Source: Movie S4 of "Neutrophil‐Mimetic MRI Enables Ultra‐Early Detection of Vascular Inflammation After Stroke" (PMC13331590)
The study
The authors make micrometre-sized iron oxide particles (MPIO, about 1.08 µm) coated with antibodies against the endothelial adhesion molecule E-selectin, as MRI probes for activated brain vessels, and test them in cultured cells and in mouse models of neuroinflammation and stroke.

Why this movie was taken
It is one of four conditions in a flow adhesion assay (cells with or without TNF-α; particles with anti-E-selectin or control IgG). Here a layer of mouse brain endothelial cells (bEnd.3) in a flow channel was left unstimulated (PBS) and received MPIO carrying control IgG (25 µg/mL iron) under one-way flow at 4 dyn/cm² shear stress. Single brightfield panel, grey, no fluorescent marker, 20x objective; one image every 5 s for 5 min, with a min:s clock at top left. Scale bar 20 µm.

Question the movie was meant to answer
How do control IgG particles behave over unstimulated endothelial cells under flow, and do any attach over time?

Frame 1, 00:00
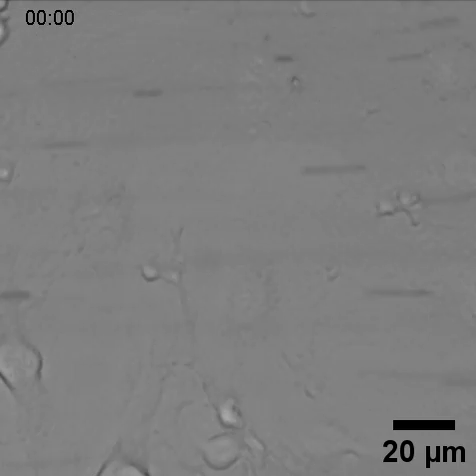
The endothelial cells here are resting bEnd.3 cells, lying thin and flat beneath a stream carrying IgG-coated iron oxide particles. Brain endothelium normally displays little E-selectin. TNF-α switches the gene on through NF-κB, and over hours the protein reaches the luminal surface, where it captures leukocytes from flow. These cells received only PBS, and control IgG should not recognise E-selectin anyway, so the experiment probes background sticking: whether settling, charge or other weak contacts can hold a 1 µm particle against the drag at 4 dyn/cm².

At the start, the particles are travelling over the layer rather than being held by it. They register as dark streaks along a common flow axis, because each moves during the exposure. Streaks of roughly 6 to 20 µm imply different speeds, probably because particles closer to the cells ride in slower fluid; a single frame cannot show which way they move. The spread cells are almost transparent, with faint margins and nuclear outlines, while a few rounded or retracted cells with thin processes stand out, perhaps stressed or loosely attached. I see no compact dark particle clearly at rest; small specks on the cells could be granules or debris, and only persistence across later frames would identify attachment.

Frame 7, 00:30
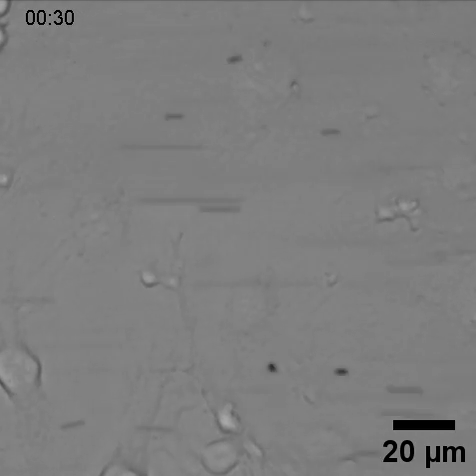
The resting endothelium is not retaining the IgG particles: over these 30 s, particles pass over it and occasionally slow down, but none stays. Most still smear into streaks, now from about 5 to more than 30 µm long. A few appear as compact dark dots, nearly still during the exposure, but each earlier one has gone by the next image, so any pause lasted less than about 10 s. Two more lie over the spread cells at 00:30, and whether they hold is still open.

These slow particles are probably skimming or briefly touching the glycocalyx, where weak, nonspecific contacts add friction. I estimate drag on a 1 µm bead here at only a few piconewtons, so even a few durable bonds should arrest it; rapid loss argues that such bonds are absent.

The ring-like speck present from the start stays with the layer and is probably a granule or debris. The cells keep their shapes and show no visible response to flow or particles.

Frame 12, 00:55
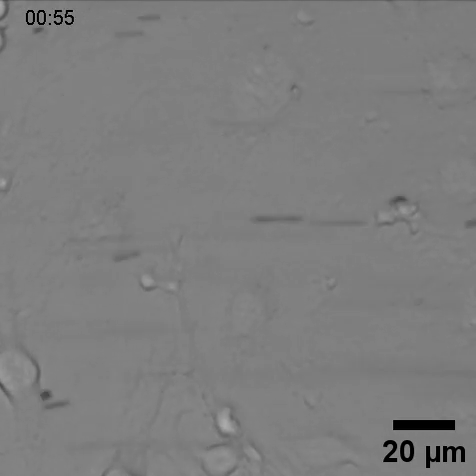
The resting endothelium still captures no IgG particles. Both dots left open at 00:30 have gone from their positions by 00:35; one short dark streak lies nearby then, perhaps one of them creeping on, and that patch is clear by 00:40. Other compact particles, including one at 00:45, also fail to persist, which is consistent with near-surface slowing without durable bonds.

A few short, dark particles are caught beside rounded cells. At 00:35 and 00:40 one lies by the lower rounded cells, but the two sightings are about 6 µm apart and so are probably different particles. Some streaks tilt off the common flow axis there. These cells probably protrude into the stream and bend the flow; they might also leave slower pockets, where a pause would be hydrodynamic rather than adhesive, but so few sightings cannot show that particles slow there more than elsewhere.

At 00:55 two new candidates appear: a compact particle beside the large rounded cell and a dark arc against the retracted cell with processes. Both are seen in only one image, so neither counts as attachment yet. The endothelial cells otherwise keep their shapes.

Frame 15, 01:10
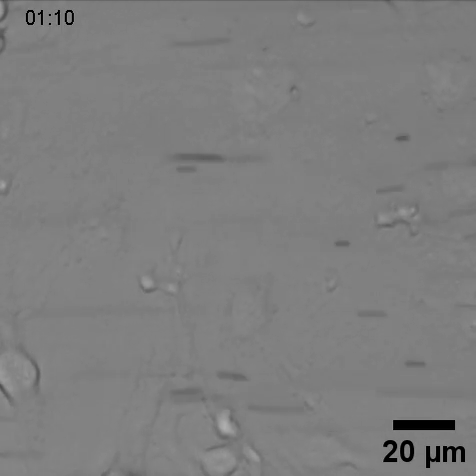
The resting endothelium has let go of both candidate IgG particles. The one beside the large rounded cell and the dark arc against the retracted cell are gone by 01:00, so each stayed under 10 s, too briefly to suggest firm bonds. A dark patch at the rounded cell's edge at 01:00 is also gone by 01:05.

At 01:10 the clearly visible particles are all streaks, the shortest about 4 to 5 µm, so even the slowest are moving. I estimate that at 4 dyn/cm² a free bead skimming the cells travels a few hundred µm/s and crosses this field in about a second. Each image therefore probably samples new particles, and the extra streaks now reflect uneven supply, not accumulation. Most of these encounters leave no trace on the layer.

Streaks beside the lower rounded cells again tilt off the flow axis, supporting local flow deflection. The cells hold their shapes.

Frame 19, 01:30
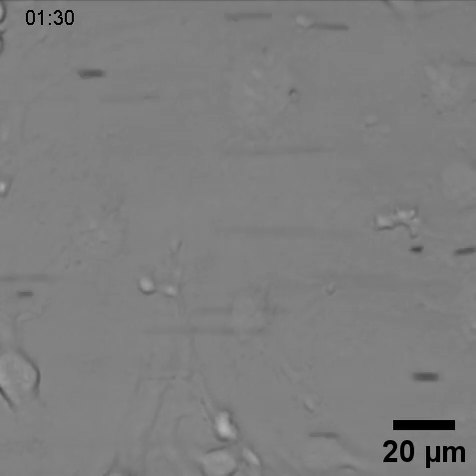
The resting endothelium still holds no IgG particles after a minute and a half. A short dark particle beside the small rounded cells and another at the field edge at 01:15 are both gone by 01:20, and one over the spread cells at 01:20 is gone by 01:25. The streams skirting the retracted cell at 01:15 also leave nothing behind. At 01:30 a particle about 4 µm long lies beside that cell, seen only once so far. Its repeated slow or tilted passers-by fit flow bending around a protruding cell, though brief contact cannot be excluded.

Streaks range from about 4 µm to faint ones near 50 µm, as expected if speed rises with height above the cells. I earlier read short marks as glycocalyx braking, but with the exposure time unknown, they could be freely skimming beads. Particle numbers fluctuate without building up, and the cells keep their shapes.

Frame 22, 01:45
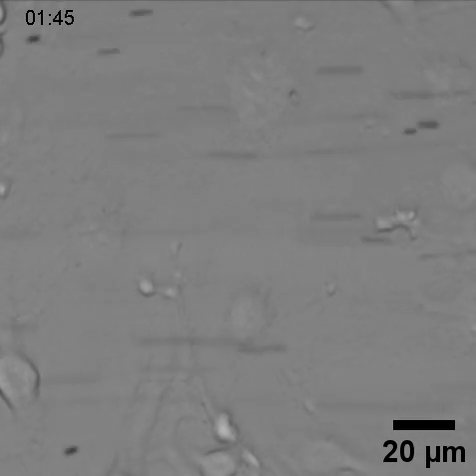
The resting endothelium still retains no IgG particles. The one beside the retracted cell at 01:30 is gone by 01:35, another over the thin processes near the lower rounded cells at 01:35 is gone by 01:40, and one over the spread cells, about 25 µm from the small rounded cells, at 01:40 is gone by 01:45.

Particle traffic is sparse at 01:35 and dense at 01:45, but this is supply rather than capture, since nearly all the new arrivals are streaks. Two neighbours over the spread cells, about 4 and 7 µm long and only about 2 µm apart across the flow, probably ride at different heights in the steep velocity gradient; unequal friction with the cell surface is an alternative. Around the retracted cell, streaks lean away on one side and back in on the other, supporting flow bending around it.

The shortest marks at 01:45 still exceed one bead's diameter, so these are probably moving too. The cells keep their shapes.

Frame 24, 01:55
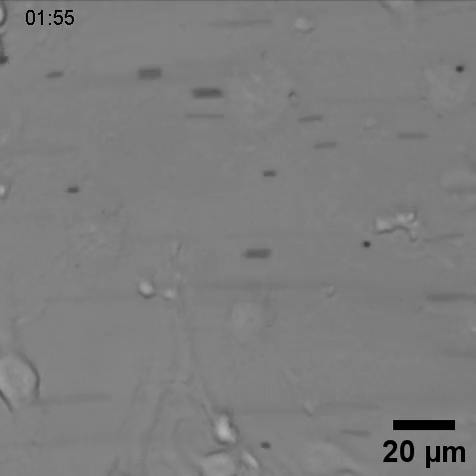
The resting endothelium still shows no confirmed capture, but two IgG particles now look as if they have stopped or nearly stopped. At 01:55 one lies beside the retracted cell and the other over the spread cells far from any rounded one. Both are compact and nearly round, without the elongation of the shortest marks at 01:45, so they barely moved during the exposure. Flow shelter could explain the first, but less readily the second; a weak nonspecific contact is possible there. Neither was present at 01:50, so their duration is unknown. A dark body at the edge of a rounded cell is equally new.

Release otherwise remains the rule: the short particles of 01:45 are gone by 01:50, and the compact one near the large rounded cell at 01:50 is gone by 01:55. Traffic again swings from sparse to dense. Several streaks are broader than the rest, about 3 to 4 µm across, and are probably small particle clusters, though defocus could also widen them. The cells keep their shapes.

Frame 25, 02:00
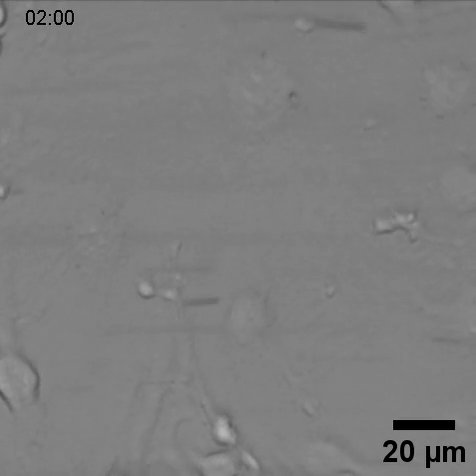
The resting endothelium has released, or never truly held, both IgG particles that looked stopped at 01:55. The one beside the retracted cell and the one over the spread cells were absent at 01:50 and are gone by 02:00, so each stayed under 10 s. The dark body at the rounded cell's edge has also cleared. Any weak contact over the spread cells was therefore too short-lived to count as attachment, and slow near-surface transit remains possible.

The broad, probably clustered particles have gone too. A cluster can offer more contact points but also feels more drag, so its passage gives no sign of nonspecific multivalent sticking.

Traffic is now sparse, leaving the cell surface unusually clear: after two minutes I see no retained dark particle, only the layer's persistent faint specks. The two darkest streaks, about 11 and 17 µm long, pass close to small rounded bodies and tilt in opposite directions, again suggesting local flow deflection. The cells keep their shapes.

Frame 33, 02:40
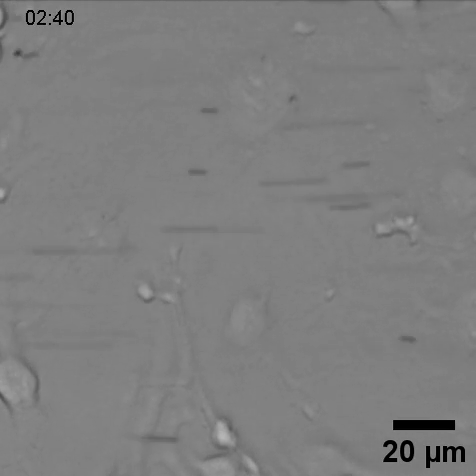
The resting endothelium still captures no IgG particles, although slow ones come close to it repeatedly. A compact particle next to a spread cell's nucleus at 02:20 is gone by 02:25. A nearly round one over the spread cells at 02:35, among the most convincing stops so far, was absent at 02:30 and is gone by 02:40. If it touched the surface, its contacts failed within 10 s.

One area about 10 µm from the retracted cell recurs: a compact particle lies there at 02:25, two short ones sit within about 3 µm of that spot at 02:35, and only streaks cross the area at 02:40. Slower flow near the protruding cell is possible, as is brief weak contact, but at this distance and with so few sightings, chance could explain the clustering.

At 02:40 a dark dot with a short tail appears near the rounded cells at the field edge. It may be a slowed cluster or two particles close together, and its persistence is untested. Traffic is dense again without accumulation. The spread cells show no obvious change, but the retracted cell has slowly altered its outline since the start: its upper, ring-like lobe has flattened into a beaded margin.

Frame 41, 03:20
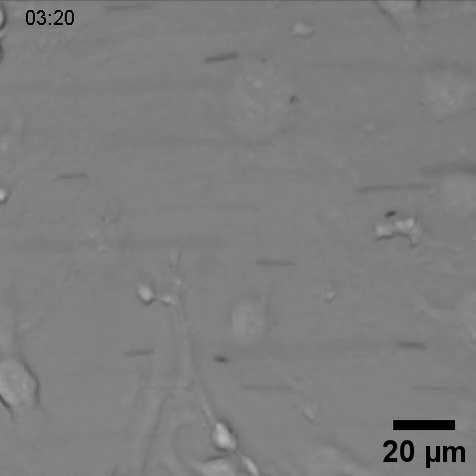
The resting endothelium still captures no IgG particles after more than three minutes, and its slow encounters continue to end in release. The dot-and-tail candidate at 02:40 is gone by 02:45. A nearly round particle over the spread cells at 03:00 is gone by 03:05, and two compact ones near the rounded cells at 03:05 are gone by 03:10. At 03:10 a nearly round dot, no longer than about 3 µm, lies about 15 µm from a small rounded cell and looks stopped, but it is gone by 03:15. Stops this brief, at scattered sites, argue against durable bonds, but cannot separate weak glycocalyx contact from slow rolling or skimming.

At 03:15 a dark streak about 24 µm long passes along the base of a small rounded cell and leaves nothing there by 03:20. It looks curved there mainly because it crosses that cell's own shaded edge; the particle's path is nearly straight. This shows close passage without capture but adds little evidence for flow bending.

At 03:20 a tilted particle about 3 to 4 µm long again lies beside the retracted cell, and another about 5 µm long lies near a spread cell's nucleus. Both are newly seen and elongated, so probably moving. The spread cells show no obvious change.

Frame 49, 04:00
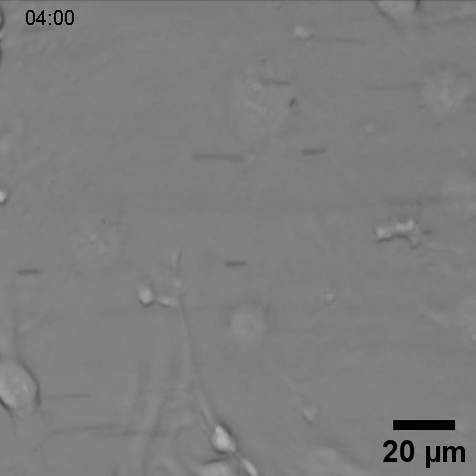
The resting endothelium passes the four-minute mark without a confirmed newly attached IgG particle. Both slow particles at 03:20, beside the retracted cell and near a nucleus, are gone by 03:25. A compact one over the spread cells at 03:40 is gone by 03:45. A dark, nearly round one at 03:55 was absent at 03:50 and is gone by 04:00; the streak then lying nearby is offset about 7 to 8 µm across the flow, so it is probably a new arrival.

At 03:50 a short dark particle tilts up over the edge of a small rounded cell and is gone by 03:55, so the cell diverts it, or slows it briefly, without holding it. Broad streaks, probably clusters, cross at 03:40 and also leave nothing behind, so even bringing several beads close together does not produce lasting nonspecific contact here.

By contrast, a dark speck about 2 µm across, at the edge of a spread cell's nuclear region, stays with the layer from 03:20 to 04:00. It is the ring-like speck present since 00:00, followed through the layer's slow common drift, and it is much fainter than the beads that look stopped, so it is probably a granule or debris rather than a captured particle. The spread cells show no obvious change.

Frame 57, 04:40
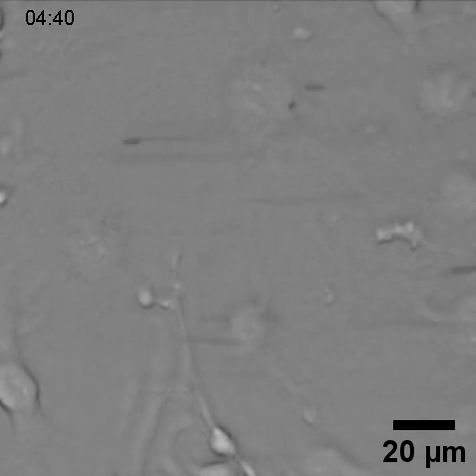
The resting endothelium still shows no newly retained IgG particle as the assay nears its end. The most convincing pause is a compact, nearly round particle at 04:20 over spread cells away from the rounded ones; it was absent at 04:15 and is gone by 04:25, so any contact lasted under 10 s. Short particles beside a nucleus at 04:05 and over the cells at 04:10 and 04:35 also fail to persist.

At the retracted cell, a dark particle on its margin at 04:05 is gone by 04:10. At 04:15 a streak about 15 µm long arches along the same edge, rising and falling by about 1 µm. This is the clearest sign so far that flow bends around the protruding cell: close passage but no capture.

At 04:40 a dark mark about 5 µm long carries a faint tail of roughly 15 µm. It could be one particle changing speed during the exposure, perhaps through brief surface friction, or two overlapping at different heights. The speck by the nuclear region stays in place. The spread cells show no obvious change, while the retracted cell now looks jagged and more continuous than its early two-lobed form.

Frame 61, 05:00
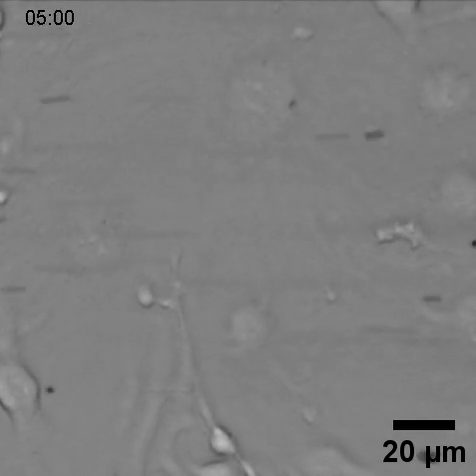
The resting endothelium shows one dark body that persists over the last 15 s, the first exception to the rapid releases. At the field edge near the tip of the retracted cell's trailing process, a compact dot absent from view at 04:40 appears as a sliver by 04:45 and remains through 05:00, creeping about 2 µm, mainly across the flow axis, and coming further into view. At about 0.15 µm/s it is far too slow for free transport, and the cell layer itself moves only about 0.3 µm meanwhile; it is probably an IgG particle or small cluster in weak nonspecific contact. It is never seen moving fast, and because it enters from outside the field, when it slowed is unknown. Its sideways drift might reflect membrane or cytoskeletal motion, or a loose tether, but the edge cuts it off, so debris remains possible.

Elsewhere release continues: a compact particle over the spread cells and one touching the cell body with long processes at 04:50 are gone by 04:55, and a short one beside the retracted cell at 04:55 is gone by 05:00. A nearly round particle beside the large rounded cell at 05:00 is new and untestable. Over five minutes, background adhesion is therefore very low, though perhaps not zero.

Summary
Unstimulated bEnd.3 cells should display little E-selectin, and control IgG should not bind it, so only weak, nonspecific contacts could oppose drag on a particle. From 00:00 to 05:00, flow carried IgG particles over the endothelium, mostly as motion streaks. Streak lengths from about 4 to 50 µm probably reflect faster flow with height above the cells. Compact particles that looked stopped, such as the two at 01:55, were repeatedly gone by the next image, so each stayed under 10 s. Traffic rose and fell without accumulation. Protruding cells bent nearby particle paths, most clearly at 04:15, when a streak arched about 1 µm around the retracted cell. The dark speck beside a nucleus is the ring-like speck seen at 00:00, followed through the layer's shared drift of roughly 7 µm, and it is much fainter than a stopped bead, so it is not a late-stuck particle. One body at the field edge persisted from 04:45 to 05:00. Spread cells showed no obvious response, but the retracted cell slowly changed outline.

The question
Control IgG particles pass over resting endothelium and rarely, if ever, attach. The movie answers this clearly for lack of accumulation in this field: apart from the edge body, no dark compact particle stays in place for even 10 s. It answers only partly whether attachment is strictly zero. The edge body may be a weakly held particle, but it is cut off by the field edge, and the dot beside the large rounded cell at 05:00 has no later frame to test it. Contacts shorter than 5 s could be missed.

The companion movies, one field each, show that lasting capture would have been visible. With TNF-α and anti-E-selectin, about 45 compact bodies are held by 05:00; with anti-E-selectin on unstimulated cells, about five, suggesting slight basal E-selectin; with TNF-α and IgG, none is held on spread cells, though a dark body recurs beside a rounded cell at the field edge. In static assays too, IgG-coated MPIO did not bind stimulated bEnd.3 cells (PMC4523685). This pattern supports antibody-dependent capture, but replicate fields are needed.

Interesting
The retracted cell sometimes has slow particles near it (01:55, 02:25, 02:35, 03:20), which could mean that its protruding body creates slow pockets. However, short marks lie within about 15 µm of it hardly more often than its share of the area predicts, so sheltering is unproven. I am fairly confident about flow deflection. Faster imaging with confocal height maps and flow modelling could test both.

The edge body crept about 2 µm in 15 s, more than the layer's roughly 0.3 µm. It could be a weak glycocalyx contact or debris. An Fc receptor is possible, though FcRn is an unlikely tether, as it binds IgG at pH 6.0 but not at 7.4 (PMC5619814). Confidence is low. A wider field, longer recording, Fc block, glycocalyx enzymes and stepped shear would help separate these.

The retracted cell changes from two rounded lobes with a forked process at 00:00 to a jagged, more continuous body with a thin trailing process at 05:00. It may be remodelling its membrane under stress, or trying to respread. I am moderately sure of the change, which exceeds that of three other rounded cells in the same field, though a focus shift contributes, and I am unsure of its cause. Actin and viability markers, with a no-flow control, would test this.

